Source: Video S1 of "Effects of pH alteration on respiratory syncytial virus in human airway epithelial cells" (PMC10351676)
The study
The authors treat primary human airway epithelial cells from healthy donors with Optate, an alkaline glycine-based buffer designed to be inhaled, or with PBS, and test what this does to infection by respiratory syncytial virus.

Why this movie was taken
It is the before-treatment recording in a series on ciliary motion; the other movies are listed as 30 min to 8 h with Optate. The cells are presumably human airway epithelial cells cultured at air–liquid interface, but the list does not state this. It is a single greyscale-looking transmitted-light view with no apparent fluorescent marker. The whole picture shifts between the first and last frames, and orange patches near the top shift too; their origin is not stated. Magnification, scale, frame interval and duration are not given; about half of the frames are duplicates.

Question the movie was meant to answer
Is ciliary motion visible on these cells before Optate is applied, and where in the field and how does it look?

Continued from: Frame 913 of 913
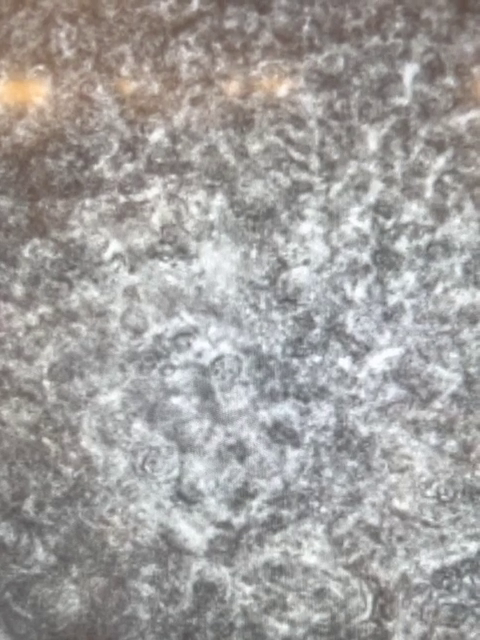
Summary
The system is presumably a human airway epithelium at air–liquid interface. In such tissue, dynein bends the cilia of ciliated cells to move mucus secreted by goblet cells. RSV enters mainly through ciliated cells, so an inhaled buffer should leave their beat intact.

Only frame numbers are available for timing. From frame 1 to 913 the epithelium stayed a coherent sheet in which scattered patches beat without pause. The patch at the granular body's lower edge swung about once every ten frames, roughly ninety times in all. Other patches took about eleven to fourteen frames, and a few up to about nineteen. No cell visibly left or changed neighbours, and no mucus visibly slid across the cells, though faint or fast material could be missed. The image drifted mainly down and right, with reversals. The orange patches usually moved less, and they are probably reflections in a microscope screen filmed by hand, since other recordings of the series show the edge of such a screen. The drift is therefore movement of the camera, not of cells.

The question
Yes: rhythmic motion, most likely ciliary beating, is visible before Optate. It covers a little under a fifth of the part of the field that stays in view. For comparison, a review of other work in a modelling study puts ciliated cover in human bronchial cultures at 0 to 0.7, averaging 0.15 (PMC12779159). The active patches lie around the granular body, to its left and beside the ringed body, toward the upper left beyond the smooth pale area, on both sides of and below the large dark hollow, next to the small dark cleft, and among the upper-right ridges. The oblique ridge, the rounded bright body and the visible lower-right cluster show no such rhythm.

It looks like small swings or a shimmer in place, not travel. Adjoining patches keep different tempos, and the quiet areas share the same camera movement, so drift, striping or screen flicker cannot explain it. Single cilia are not resolved. If the file plays at sixty frames a second, which is not stated, the main patches make about four to six strokes per second; screen refresh could distort this value.

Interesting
1. The granular body is rocked to and fro along one direction (frames 1–913) without being carried away. Its swing waxes and wanes about every hundred frames, as expected where two neighbours with ten- and eleven-frame strokes pull on the same material. I am confident of the rocking and moderately so of the cause. It could be a swollen or secretory cell, or mucus held in place. MUC5AC and acetylated-tubulin staining of the same field after high-speed imaging would tell.

2. Tempo changes abruptly between neighbours, yet most patches swing as one. Beside the large dark hollow the pattern instead runs across the patch, away from the granular body, like a short metachronal wave. Scattered patches that are not locked together might explain why no transport is seen; confidence is low. Tracer beads with high-speed imaging, before and after a gentle wash, would test this.

3. The same search in the recordings at 30 min, 2 h and 8 h with Optate finds only about 1% of the field or less beating. This does not show inhibition: the fields differ, and the 30 min and 2 h views are softer, so cilia may be out of focus. My confidence in a biological difference is low. Several matched fields per time point, focused on the cilia, with a PBS control, are needed.

